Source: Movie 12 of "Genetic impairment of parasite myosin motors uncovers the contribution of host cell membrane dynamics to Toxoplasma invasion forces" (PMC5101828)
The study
Toxoplasma gondii is a single-celled parasite that lives inside the cells of warm-blooded animals. The authors take tachyzoites (the invasive stage) genetically deprived of motor proteins, myosin A (MyoA) or myosin B/C, put them in contact with several kinds of cultured non-phagocytic mammalian cells, and film the encounters at high resolution, comparing them with parasites that have MyoA.

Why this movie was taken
It is one of a set of live recordings of MyoA-deficient (ΔMyoA) tachyzoites with different host cell types. Here the host is a PtK1 cell, a rat kangaroo kidney epithelial line. The movie follows a ΔMyoA tachyzoite. It is a single greyscale transmitted-light panel, apparently differential interference contrast (DIC) as in the related figure, with no fluorescent marker. The printed clock (min:s.ms) runs from 00:00.000 to 08:38.405 over 493 frames, about 1 s apart. Scale bar 5 µm.

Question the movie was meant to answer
What happens to the position and shape of a tachyzoite lacking MyoA, over time, when it meets a PtK1 cell?

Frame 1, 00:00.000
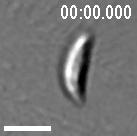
A *Toxoplasma* tachyzoite lies alone on a smooth field, intact and apparently still outside the host. It is a smooth crescent about 7.5 µm long and 2.5 µm wide, the normal shape for this stage, which is held by subpellicular microtubules and the inner membrane complex beneath the plasma membrane. No constriction or surrounding vacuole is visible. The PtK1 cell is probably the faintly textured background, since these epithelial cells spread very thin, but no host edge or ruffle can be identified. Which tip is apical is also unclear from this frame.

In other work, a tachyzoite attaches by its apical end and secretes micronemes and rhoptries, whose RON proteins form a ring-shaped junction with the host membrane. MyoA, anchored in the inner membrane complex, pulls on actin linked to surface adhesins and drives the parasite through that ring within tens of seconds, pinching its body as it passes and wrapping it in a vacuole of host membrane.

This ΔMyoA parasite lacks that main motor. The experiment asks whether it can still move or enter, and whether any force comes from other parasite myosins or from host actin and membrane. Shape will be informative: a travelling constriction would suggest passage through a junction, whereas bending or squeezing without progress would suggest outside forces.

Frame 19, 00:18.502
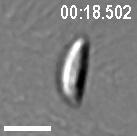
The parasite has barely moved: in 18 s it neither glides nor begins a visible entry. It shifts sideways by only about 0.4 µm, with little net progress along its long axis, and it looks slightly straighter, with a blunter lower end. The change builds up gradually and is clearest in the last few seconds. A small roll or tilt of a curved, rigid cell would explain it, as would slight settling on the host surface; the frames cannot separate these from medium or stage drift.

Tachyzoites with MyoA typically glide at a micrometre or more per second and can complete invasion within about 20–30 s, so this stillness fits loss of the main motor, though an attached parasite with MyoA can also pause. The body shows no constriction, so nothing indicates passage through a junction yet. The faint surrounding texture shifts without forming a ruffle or protrusion, leaving no visible sign that the PtK1 cell is responding.

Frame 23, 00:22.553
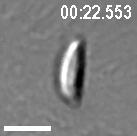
The parasite is slowly pivoting rather than travelling. Its upper tip swings sideways by about 0.5 µm, mostly in the last two seconds, while the lower end stays almost in place, turning the long axis by only a few degrees. Uniform stage drift would carry both ends together, so it cannot by itself explain this movement. The lower end may be loosely held, probably by surface adhesins on the host or substrate, with the other end freer to sway. Which end is apical remains unclear, so this cannot be called apical attachment.

The upper tip also draws slightly toward the lower end, and the crescent looks marginally shorter. A small tilt out of the focal plane would explain that better than true shortening, given the stiff microtubule-supported cortex. Medium flow, thermal motion or small movements of the surface below could all drive such a swing without a parasite motor. Still no constriction or host protrusion is visible, so nothing points to entry.

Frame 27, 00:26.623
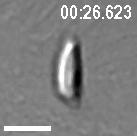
The parasite keeps pivoting about its lower end without travelling. Over 4 s its upper tip swings sideways by another 0.5–0.7 µm and the middle of the body moves less than half as far, while the lower tip stays put, so the long axis turns by roughly 5°. This graded displacement strengthens the earlier idea that the lower end is held, probably by surface adhesins, and the rest is free to sway.

The swing is in small steps rather than one stroke, and the crescent keeps its outline, as expected if the microtubule-supported cortex turns as one stiff piece. Residual parasite motility could contribute, since in other work tachyzoites lacking MyoA still move occasionally, but flow or a shifting host surface would look the same. Nothing here resembles the rapid spinning known as twirling. No constriction travels along the body and no host ruffle rises beside it, so entry has not visibly begun.

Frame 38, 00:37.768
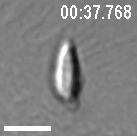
The tachyzoite is still turning without gliding or entering, but something new shows at its lower end. Over 11 s the upper tip sways about 0.4 µm further in small steps. The lower part now shifts too, by 0.2–0.3 µm, so the earlier idea of a fixed lower anchor weakens. The body changes from a lopsided crescent to a more even spindle, probably because a stiff, curved cell is rolling or tilting.

A faint rounded knob about 1 µm across becomes distinct beyond the lower end, and a slight bulge appears on the flank just above it. These could be host membrane rising around that end, a bleb or remnant of parasite membrane, or a tip coming into focus as the body rolls; the contrast cannot identify which. Fine oblique striations also sharpen beside the upper half, probably cytoskeletal fibres or membrane folds in a thin PtK1 cell, though a focus change could reveal them. No constriction moves along the parasite, so there is still no sign of junctional entry.

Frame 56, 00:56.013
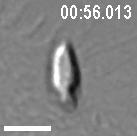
The parasite now shows a waist near its lower end, the first good evidence that entry may have begun. Over 18 s the shoulder beside the faint knob sharpens into a narrow neck, which moves roughly 0.9 µm up the body. The part beyond it lengthens from about 1 to 2 µm and stays low in contrast, as it might if covered by host membrane. Body plus knob measures about 7.4 µm, close to the original crescent, so the knob is probably the parasite's own end rather than a bleb. That end would then be apical, although no conoid is resolved.

A junctional ring squeezing the cortex would explain the neck. Both tips shift only 0.2–0.3 µm, so the ring seems to climb a nearly stationary parasite, at about 0.05 µm/s. This would fit host membrane advancing, but weak parasite traction could contribute, and rolling could exaggerate the waist. A fold sharpens beyond the upper tip, probably in the PtK1 surface, with no clear link to the parasite.

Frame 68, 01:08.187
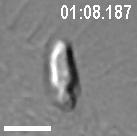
Entry appears to have slowed almost to a halt with the parasite gripped near its lower end. The waist persists for the whole 12 s while the body above it sways sideways by about 0.4 µm, so a real constriction, probably a junctional ring, now looks more likely than an outline produced by rolling. Relative to the two ends, the waist climbs only about 0.2 µm, close to the measurement limit and slower than the earlier 0.05 µm/s. About 5 µm of tachyzoite still lies above it.

A parasite with MyoA usually passes through in tens of seconds, so a stall here would fit weak traction, though invading parasites can also pause. A faint contour becomes clearer beside the waist, and another fringes the lower end; these may be host membrane gathering around the parasite, but they could also reflect a focus change. The blunter, straighter outline above the neck may come from tilt or from resistance at the ring. No large ruffle rises from the PtK1 surface.

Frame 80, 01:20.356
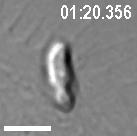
Entry has resumed slowly, so the halt in my last note was probably only a pause. Over 12 s the waist moves about 0.2 µm up the field while the tachyzoite shifts about 0.2 µm the other way. The part beyond the waist grows from roughly 2.3 to 2.8 µm and the part still above it shortens from about 5.1 to 4.6 µm. A granule inside the parasite gives an independent check: the waist comes about 0.3 µm closer to it, as expected if a junctional ring is travelling along the body.

At about 0.04 µm/s, this matches the earlier creeping pace and is far slower than typical MyoA-driven entry. The nearby surface folds also shift slightly, so drift or host movement may account for the parasite's displacement. A smooth contour now cups the lower end and a faint flap persists beside the waist, probably host membrane enclosing the parasite. Whether weak parasite traction or advancing host membrane supplies the force remains open.

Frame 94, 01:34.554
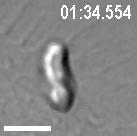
The tachyzoite keeps inching into the host, and the part that has passed the waist is widening again. Over 14 s the waist shifts only about 0.2–0.3 µm along the body, bringing it closer to the internal granule. That is about 0.02 µm/s, slower than before and near the measurement limit. The leading part meanwhile changes gradually from a narrow peg to a rounded lobe with a distinct edge, as expected if a compressed cortex recovers beyond a junctional ring, though rolling could also broaden it.

The parasite now bends at the neck, its outer part leaning to one side. The upper tip and the nearby surface folds move about 0.4 µm in a similar direction, while the lower end moves less; host-surface movement or drift could therefore explain much of the lean. The contours around the lobe and beside the neck persist, probably host membrane enclosing it. The source of force remains unresolved.

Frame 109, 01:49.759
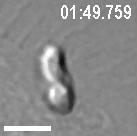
The tachyzoite keeps passing slowly through the constriction, which now looks tighter. Over 15 s the part beyond the waist grows from about 2.8 to 3.3 µm and the part above it shortens from about 4.6 to 4.0 µm, while total length hardly changes. That is roughly 0.03 µm/s, still a creeping pace. The notch deepens gradually and the leading part becomes a blunter, more distinct lobe, as expected if the cortex is squeezed at a junctional ring and re-expands beyond it. The internal granule is no longer distinct near the neck, so it has probably reached the squeezed region or left focus.

The upper tip shifts about 0.5 µm, much as the nearby surface folds do, so that displacement is probably drift or host movement. The waist moves the opposite way along the body, which drift cannot explain. The contour around the lobe widens on one side and the pocket beside the neck becomes clearer, probably host membrane loosely enclosing the parasite. That fits a host contribution, but does not exclude weak parasite traction.

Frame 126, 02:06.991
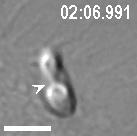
The tachyzoite is still creeping inward through a tight constriction. Over 17 s the part beyond the neck grows from about 3.3 to 3.6 µm and the part outside shortens from about 4.0 to 3.8 µm, or about 0.01–0.02 µm/s. The neck stays nearly level while both parasite ends shift about 0.3 µm in the inward direction, so this time the body seems to slip through a stationary ring rather than the ring climbing the body. That makes inward movement of the parasite more plausible than earlier, although the nearby surface folds also shift slightly and a host push or pull would look similar.

The outer body now tapers into the neck and the leading part rounds up sharply below it, as expected if a junctional ring squeezes a cortex that re-expands beyond. The authors' arrowhead marks this neck. The contour around the leading part widens and continues past the neck along one flank, probably host membrane forming a loose vacuole. A faint short projection also appears beside the outer body; it could be a host membrane process, but its origin is unclear.

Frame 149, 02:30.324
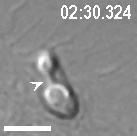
The tachyzoite is being squeezed harder more than it is advancing. Over 23 s the outer part shortens from about 3.9 to 3.5 µm and the inner part gains only 0.1–0.2 µm, about 0.01 µm/s, near the measurement limit. Meanwhile the short waist draws out gradually into a slender stalk roughly 1 µm long, with the outer part rounding into a small bulb and the inner lobe widening slightly. A single narrow ring would give a sharp notch, so the compression now seems to act along a stretch of the body, perhaps where host membrane hugs it beyond the junction. Cytoplasm displaced both ways from the neck could explain the swelling on either side, though a tilted outer end would also look shorter and rounder.

The contour along one flank now runs almost straight from the inner end to the outer bulb, enclosing a clear pocket beside the neck. This is probably a host membrane sleeve rising around the parasite, which favours a host contribution without ruling out weak parasite traction. A sharper surface fold meets the outer tip, but the faint projection beside it has faded, so that was probably not a lasting host process.

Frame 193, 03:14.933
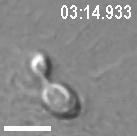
The tachyzoite is now being stretched into a dumbbell more than it is advancing. Over 45 s the thin stalk lengthens slightly to about 1.2 µm, the outer bulb stays near 2.5 µm, and the inner lobe becomes a fuller oval. End-to-end length rises from about 7.7 to 8.2 µm, mainly because the bulb moves 0.6 µm outward and sideways while the inner end shifts much less. Little of the bulb has passed inward, so entry is nearly stalled, probably under strong compression at or beyond the junction.

The flank contour fades and its clear pocket disappears by about 02:59, leaving separate outlines hugging bulb and lobe. My steadily rising sleeve therefore looks doubtful: this was probably a transient host membrane fold that collapsed onto the neck or withdrew, though a focus change could contribute. The bulb swings away from that flank as the fold is lost, as if a tether had slackened, but host movement could do the same. Such deformation without progress suggests host squeezing against weak parasite traction, without proving it.

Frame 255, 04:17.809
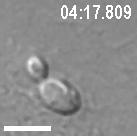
The tachyzoite has lost its long stalk and is now pinched at one short notch, with little sign that the outer bulb is passing inward. From about 03:25 to 03:56 the inner lobe broadens up into the stalk until the two parts almost touch; the change then slows. The lobe lengthens from about 4.8 to 5.2 µm, the bulb stays near 2.5 µm, and total length falls from about 8.2 to 7.8 µm.

Compression along the stalk has probably eased, letting that segment re-expand while a tight ring, probably the junction, persists at the bulb's base. Host membrane loosening its grip could explain this, as could the stalk being drawn inward by weak parasite traction. A tilt could also hide part of the stalk.

The lobe is about 3.5 µm wide, broader than a normal tachyzoite, and small granules become distinct inside. Displaced cytoplasm, vacuole space around the parasite or swelling from cortical damage could contribute. Complete entry is not assured.

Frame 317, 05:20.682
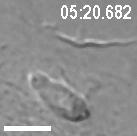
The tachyzoite fades and then appears under one continuous outline, so whether its outer bulb has passed inward is hidden at the critical moment. The notch, again marked by the authors, outlasts their arrowhead: bulb and lobe are still separated by a dark gap at about 05:05. Between 04:49 and 05:05 the bulb turns angular, loses roughly half its contrast while still outside the notch, and a second membrane-like line rises along the lobe's flank. By 05:13 the middle of the body is almost invisible; one second later a continuous rim runs from bulb to lobe, with a slight dent where the notch was.

So sudden a switch probably reflects a focus step, although the gradual fading before it does not need one. Host membrane closing over the bulb could explain both the flank line and the lost contrast. So could leakage or lysis of a crushed parasite, since trapped MyoA-null tachyzoites have been reported to die, probably from host compression (PMC6893294).

The bulb now spans about 1.7–1.8 µm and lines up with the lobe; total length stays near 7.8 µm. A fold beyond the bulb grows prominent and moves roughly 1 µm toward the parasite, so the PtK1 surface is active, and host movement or drift may explain some of the bulb's nearly 2 µm displacement.

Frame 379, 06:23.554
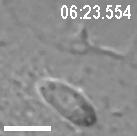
The tachyzoite has lost its constriction and relaxed into a smooth oval, as expected if its last part has passed into the host. The residual notch flattens between about 05:20 and 05:52, and no separate outer bulb remains. A membrane-like edge flares past the outer tip until about 06:02, then rounds into a continuous rim, perhaps as host membrane closes behind the parasite. The rim could be vacuole membrane or simply the parasite's own edge, so sealing is not proven. Nor does a single outline exclude damage: in the authors' failed HBMEC encounter, a pinched tachyzoite also regains one outline within about 20 s, but only as it is released, visibly deformed. Here the body does not come away; it stays faint, with dark granules inside, so viability cannot be judged.

Both ends shift about 1 µm toward the inner end while length stays near 7.6–7.9 µm; the surface fold moves broadly the same way, so host movement or drift probably carries the parasite.

About 3 µm away, that fold kinks, branches and curls into a loop roughly 1.5 µm across by 06:13, like a ruffle folding back. PtK1 membrane is therefore active, but this loop does not visibly touch the parasite.

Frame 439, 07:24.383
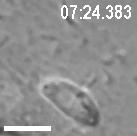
The tachyzoite now sits quietly as a smooth oval, while the PtK1 membrane activity nearby dies down. For a minute the parasite keeps a length of about 7.7 µm and its neck does not return. This favours completed entry over a fold hiding a persistent pinch, though sealing of the vacuole still cannot be seen. Both ends shift only about 0.3 µm together, so drift or host movement is enough to explain the motion. Inside, a clear rounded area about 1.5 µm across and dark patches along one side become more distinct; these are probably organelles, with the clear area perhaps the nucleus, coming into focus as the body settles.

The membrane loop opens or flattens within about 10 s. The remaining fold bends into a V by 06:43, shortens, then breaks into small remnants by 07:24. The parasite stays sharp throughout, so defocus alone is unlikely. A ruffle losing its actin support and sinking back would fit, as would a retracting lamella edge. Neither visibly acts on the parasite.

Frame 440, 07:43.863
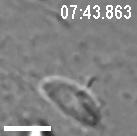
The parasite is found at rest as the same smooth oval after a break in the recording: the clock jumps 19 s between consecutive frames, and the whole field is dimmer afterwards. Its length is again near 7.7 µm, both ends lie within about 0.2 µm of where they were, and the clear rounded area and dark patches keep their places. No constriction has returned, so it has probably stayed put, although nothing in between was seen. A stable shape fits a parasite lodged in the host, but a dead one would also keep still, so it adds little to the case for entry. The pale rim looks broader around the outer end, which a focus change during the break could explain.

The last remnants of the PtK1 fold are no longer visible, consistent with continued flattening or retraction, or with refocusing. A short rod about 1 µm long, faintly present before beside the parasite's flank, is now sharper; it may be a host mitochondrion or a small membrane fold. It does not visibly deform the parasite.

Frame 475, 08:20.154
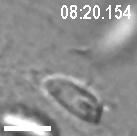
The tachyzoite stays put inside its smooth oval outline and no neck returns, so completed entry still looks the best reading. Its length holds near 7.4–7.6 µm and it shifts by only about 0.3 µm. Its inner end becomes more angular while the internal dark patches rearrange, probably through a slight roll or focus change, as the clear central area persists.

The rod beside the flank is now more likely a small host membrane fold than the mitochondrion I suggested: from about 07:56 a pale flap joins it to the rim, then it flattens and fades by 08:20. Small bright dots near the inner end could be vesicles or membrane remnants. About 3 µm away, a short PtK1 fold forms by 08:08 and turns, so host surface activity has not ceased.

A blurred elongated body appears within seconds, probably another tachyzoite or loose cell above the focal plane, and a sharper bright one moves in near the parasite. Neither visibly touches it.

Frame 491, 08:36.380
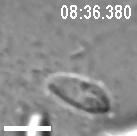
The tachyzoite turns for the first time in more than two minutes, and it does so just as a loose body passes its inner end. Until about 08:29 its axis is steady within about 1°. The passing body, probably a free tachyzoite, reaches the bright dot beside the inner end at 08:29–08:31, and the turn starts in those same seconds, reaching about 11° by 08:36. The inner end sweeps roughly 1 µm, while the outer end moves about 0.4 µm. A nudge, or flow carried with the body, is therefore the likeliest cause, though contact in depth cannot be seen. The turn continues after the body has moved on, so residual parasite or host movement may contribute.

The inner end rounds off and the dark patches rearrange, so the body probably also rolls. Length stays near 7.2–7.4 µm and no neck returns. In other work, twisting helps seal the vacuole, but nothing here shows sealing or a parasite-driven turn. That the parasite swings so readily also leaves open that it is only loosely held by the PtK1 cell rather than sealed inside. The nearby fold tilts the same way, so host-surface movement could contribute.

The flank flap shrinks to a bead that moves with the rim, and the dot stays near the inner end, perhaps vesicles or membrane remnants.

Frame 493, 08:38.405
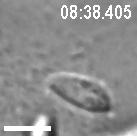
The tachyzoite's turn has almost stopped, leaving it a smooth oval at rest on or in the PtK1 cell. In these last 2 s both ends shift by 0.25 µm or less, and any further rotation is within frame-to-frame variation. The internal dark patches keep their arrangement, and the dots at the flank and inner end stay beside the body. The blurred body nearby, probably a loose tachyzoite or cell, moves about 0.7 µm without the parasite following, so nothing suggests it is pushing the parasite now. The small PtK1 fold loses contrast, perhaps flattening or leaving focus.

Overall, this ΔMyoA parasite was seen to be taken in at least halfway, and complete but slow entry is the simpler reading: its constriction first appeared near 00:56 and was gone by about 05:52. That is roughly five minutes, against 20–30 s in parasites with MyoA but within the stop-and-go range of up to almost 10 minutes reported for MyoA-null ones (PMC3954763). The alternative is that host compression crushed it and then let go, since it stays faint beside strongly contrasted loose tachyzoites. Stalling and stretching fit host force with weak parasite traction, but the movie cannot separate these or show that the vacuole sealed or the parasite lived.

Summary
A tachyzoite normally enters by using MyoA to pull itself through a ring-shaped junction with the host membrane, usually within 20–30 s (PMC3954763). This ΔMyoA parasite first swayed without gliding (00:00–00:37), then developed a neck near one end by 00:56. The neck crept along the body at about 0.01–0.05 µm/s with pauses, as expected for a junctional ring, and the leading part re-expanded beyond it (01:08–02:07). Progress then nearly stopped while the parasite was drawn into a dumbbell with a thin stalk (02:30–03:15). The stalk re-expanded by about 03:56, leaving a short notch that was still visible at about 05:05. The body then faded, and a continuous outline appeared within one second near 05:14, probably at a focus step; the last dent flattened by 05:52. By 06:23 the parasite was a smooth oval. It then stayed at rest, apart from a break in recording (07:24–07:43) and a turn of about 12° that began near 08:30 as a loose body passed.

Slow entry over about five minutes is the simpler reading, and lies within the stop-and-go range, up to almost 10 minutes, reported for MyoA-null parasites (PMC3954763). The final passage was not clearly seen, however, and a parasite damaged by host compression and then released from the grip remains possible. Host membrane movement probably contributed, as may weak traction by other parasite motors.

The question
The parasite changed from a crescent to a severely pinched dumbbell, then to a single oval about as long as before but broader and much fainter. Its position relative to the neck shifted slowly until no outer part remained. Its body also turned and moved by micrometres in the field, partly through host movement or drift.

The movie answers the question partly. Shape is clear: 00:00 shows the crescent, 00:56 the first neck, 02:07 the marked constriction, 05:05 the last distinct bulb, and 06:23 and 08:38 the oval. Entry itself is inferred, because no marker shows the junction, host membrane or vacuole sealing. The parasite's survival and the source of force remain unknown.

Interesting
1. Progress stalled with about half the body inside, while compression spread from a notch into a stalk about 1.2 µm long that relaxed by 03:56. In other work, MyoA-null parasites stall for up to 8 minutes, roughly when the nucleus reaches the junction (PMC6893294); host actin gripping the body could also explain it. The shape change is clear, the cause uncertain. Imaging RON4, the parasite nucleus, host actin and host membrane together, with host-selective actin inhibition, would test this.

2. The parasite lost much of its contrast before the notch was gone: the outer bulb had lost roughly half by 05:01, and the whole body ended at about a third of its starting contrast, although loose tachyzoites passing later remained strongly contrasted. The authors' U2OS entry movie shows that an enclosed parasite also loses about half its contrast, so host covering and defocus could account for much of this; leakage or lysis under compression is the alternative. Confidence is low. A viability or parasite-cytosol marker, with inner membrane complex and vacuole markers in three dimensions, would separate these.

3. The late turn began in the same seconds as a loose body reached the parasite's inner end, so a nudge or local flow is likelier than delayed twisting to seal the vacuole. Confidence in a sealing role is low, and such easy movement may mean the parasite was only loosely held. Outside-only dye access and host-fixed landmarks, compared across many ΔMyoA and MyoA-bearing parasites, would test it.

